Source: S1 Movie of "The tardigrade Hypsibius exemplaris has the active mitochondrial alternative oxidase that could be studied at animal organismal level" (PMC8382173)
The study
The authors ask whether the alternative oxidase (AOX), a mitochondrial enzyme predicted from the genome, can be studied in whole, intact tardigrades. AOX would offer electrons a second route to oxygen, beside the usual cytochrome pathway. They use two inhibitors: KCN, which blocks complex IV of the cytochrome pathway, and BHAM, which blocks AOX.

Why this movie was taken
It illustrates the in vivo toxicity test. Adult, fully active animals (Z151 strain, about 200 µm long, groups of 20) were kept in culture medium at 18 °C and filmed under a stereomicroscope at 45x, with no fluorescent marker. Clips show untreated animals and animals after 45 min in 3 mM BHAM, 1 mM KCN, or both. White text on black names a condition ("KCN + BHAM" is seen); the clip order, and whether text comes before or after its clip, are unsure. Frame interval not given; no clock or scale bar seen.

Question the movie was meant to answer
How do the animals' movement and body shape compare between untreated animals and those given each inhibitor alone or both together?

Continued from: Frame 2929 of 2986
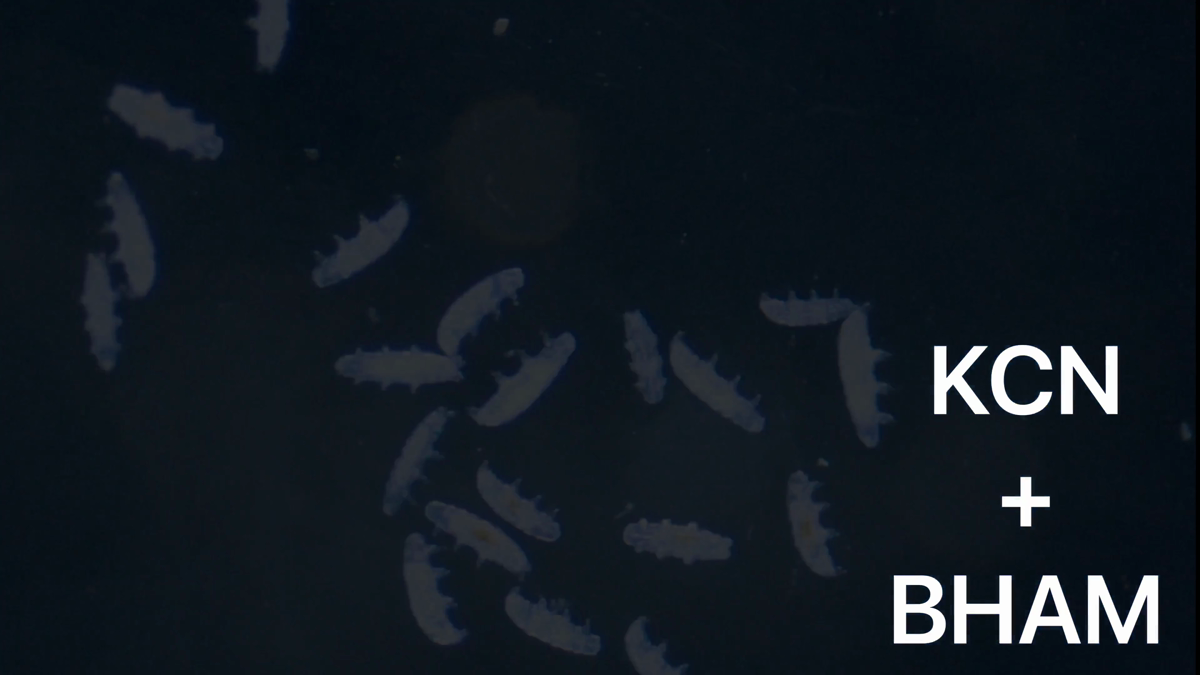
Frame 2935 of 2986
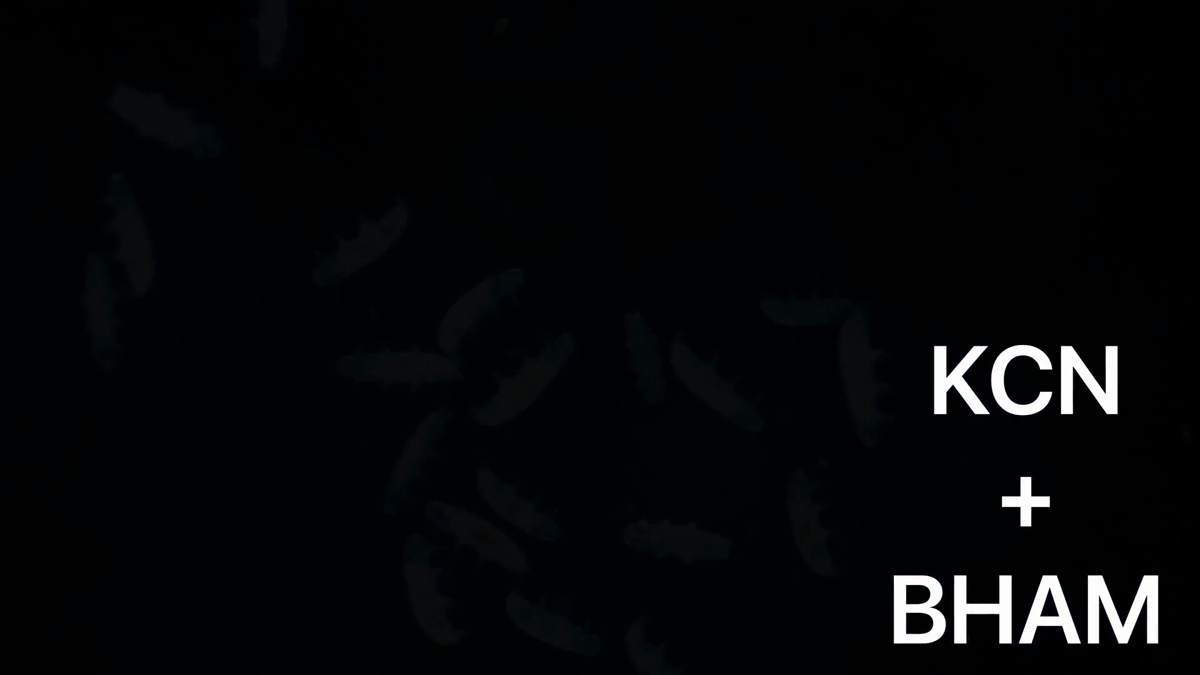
The tardigrades given both inhibitors show no detectable muscle work as the fade-out nearly hides them: their faint trunk outlines keep the same positions and gentle bends, with no curl forming. Most legs are now too dim to judge, so small leg strokes could no longer be detected, and this interval adds almost nothing to the longer still ones.

The evidence therefore ends with extended, immobile animals, as expected if too little ATP remains for movement once complex IV and, presumably, AOX are blocked. Summed toxicity to nerve or muscle would look the same. The extended outlines also cannot show whether the paralysis is reversible; that would need the inhibitors washed out and the animals watched for returning leg strokes.

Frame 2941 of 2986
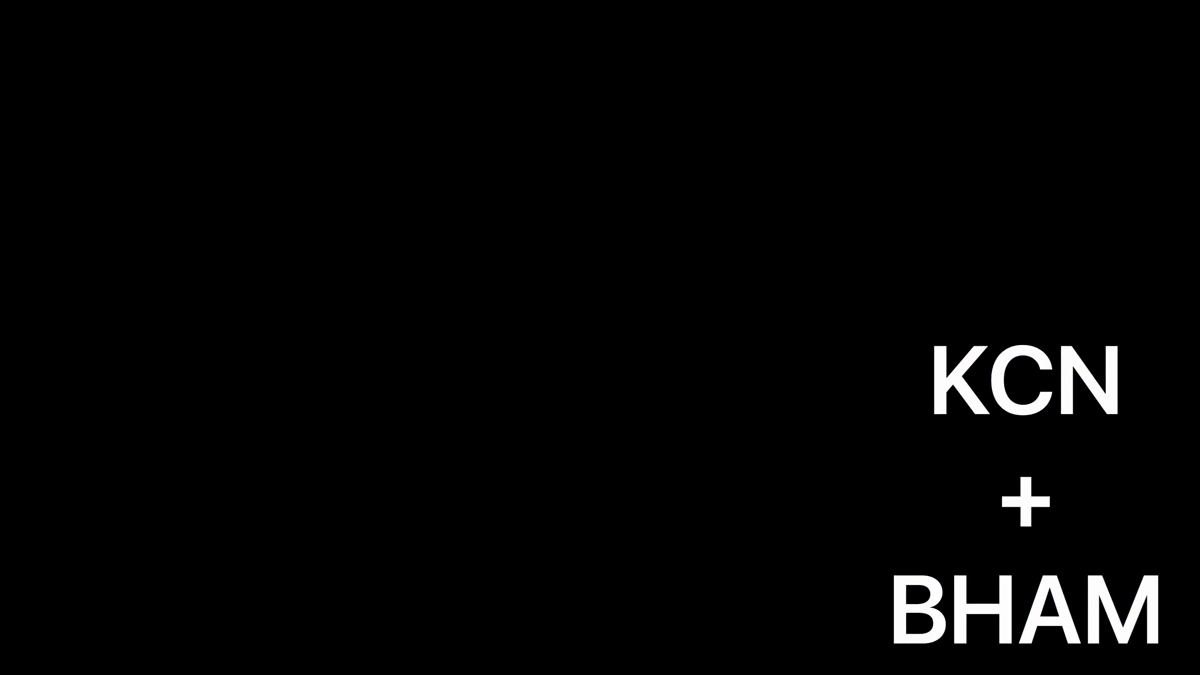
No tardigrades are visible any more, because the fade-out has reached black and only the "KCN + BHAM" label remains; this tells us nothing about death or recovery. The last visible state of the animals given both inhibitors is still extended, full-bodied immobility.

If both exits for electrons are closed, ubiquinol cannot be reoxidised, so complex I should stall too and proton pumping should fail. In other animals' mitochondria, ATP synthase can then run backwards and consume glycolytic ATP, which might help explain why glycolysis does not sustain visible movement here. KCN alone would leave AOX to reoxidise ubiquinol, consistent with that group's rare, weak bouts. The movie shows behaviour, not electron flow, and each group was filmed after 45 minutes of treatment, so neither the onset of paralysis nor its reversibility can be read from it.

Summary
*Hypsibius exemplaris* moves by muscles pulling on a cuticle held out by body-fluid pressure, using ATP made mainly by mitochondria. Four separate groups appear in turn; frame numbers are the only times. All nineteen untreated animals (frames 55–517) repeatedly curl, straighten or step, each on its own rhythm. Under BHAM (frames 559–1081), about five of twenty rebend or turn strongly, a few make small movements such as a single leg stroke, and about eleven hold ventral curls without moving. Under KCN (by frame 1489 to 1915), about four of nineteen turn, shorten or draw in an end slowly, and the rest hold mixed bends. With both inhibitors (frames 1957–2935), twenty lie extended with legs outstretched and show no active movement, only slight drift.

This pattern fits the cytochrome route powering most normal activity. AOX may support a small remainder under KCN, by letting complex I keep pumping protons. The movie shows behaviour, not electron flow. Treatment preceded filming, so neither onset nor recovery is seen, and the fades and black screens carry no biology.

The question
The movie answers clearly for the combined treatment and partly for each inhibitor alone. Controls change posture continually (frames 61–517). BHAM animals are mostly curled and less active, though a minority still curl and straighten (frames 559–1081). KCN animals have mixed, mostly curved postures and rare, weak movements (frames 1489–1915). Animals given both are extended and immobile, with trunks full and no wider than in the other groups (frames 1957–2911). End-to-end span is about 3.3 trunk widths with both, 2.4–2.5 under KCN and 1.8–1.9 under BHAM. The loss of movement from KCN alone to both rests on about four moving animals. Because BHAM alone stilled about half its group, two independent effects would predict fewer than two movers in twenty, so finding none does not by itself show an AOX-specific interaction. One group per condition, and equal playback speed and magnification only assumed, limit the comparison. The movie cannot establish the respiratory mechanism or death.

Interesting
1. BHAM animals differ: a few stay active while about eleven hold curls without a visible leg stroke. Uptake, energy reserves or an effect outside AOX could explain this; BHAM was dissolved in methanol in a related tardigrade study (PMC8015188), so solvent could matter too. I am fairly sure of the pattern, unsure of the cause. Track individuals across doses with a solvent control, and compare another AOX inhibitor or AOX knockdown.

2. Extended trunks prevail only with both inhibitors; KCN alone leaves many curved. Residual ATP might maintain ventral muscle tone, whose loss lets turgor straighten the body; rigor is an alternative. Straightening under cyanide alone is reported in another tardigrade (PMC13257105), and oxygen-starved tardigrades stretch out but inflate (PMC10507709), which these do not visibly do. The posture difference is clear, its cause is a guess. Measure ATP, trunk stiffness and volume, film the onset, then wash out the inhibitors.

3. Dark gut contents show in many controls but few animals given KCN, alone or combined. Feeding history, gut emptying or lighting could explain this, and feeding state could alter energy reserves. My confidence is low. Film the same animals before and after treatment, and compare fed with starved groups.

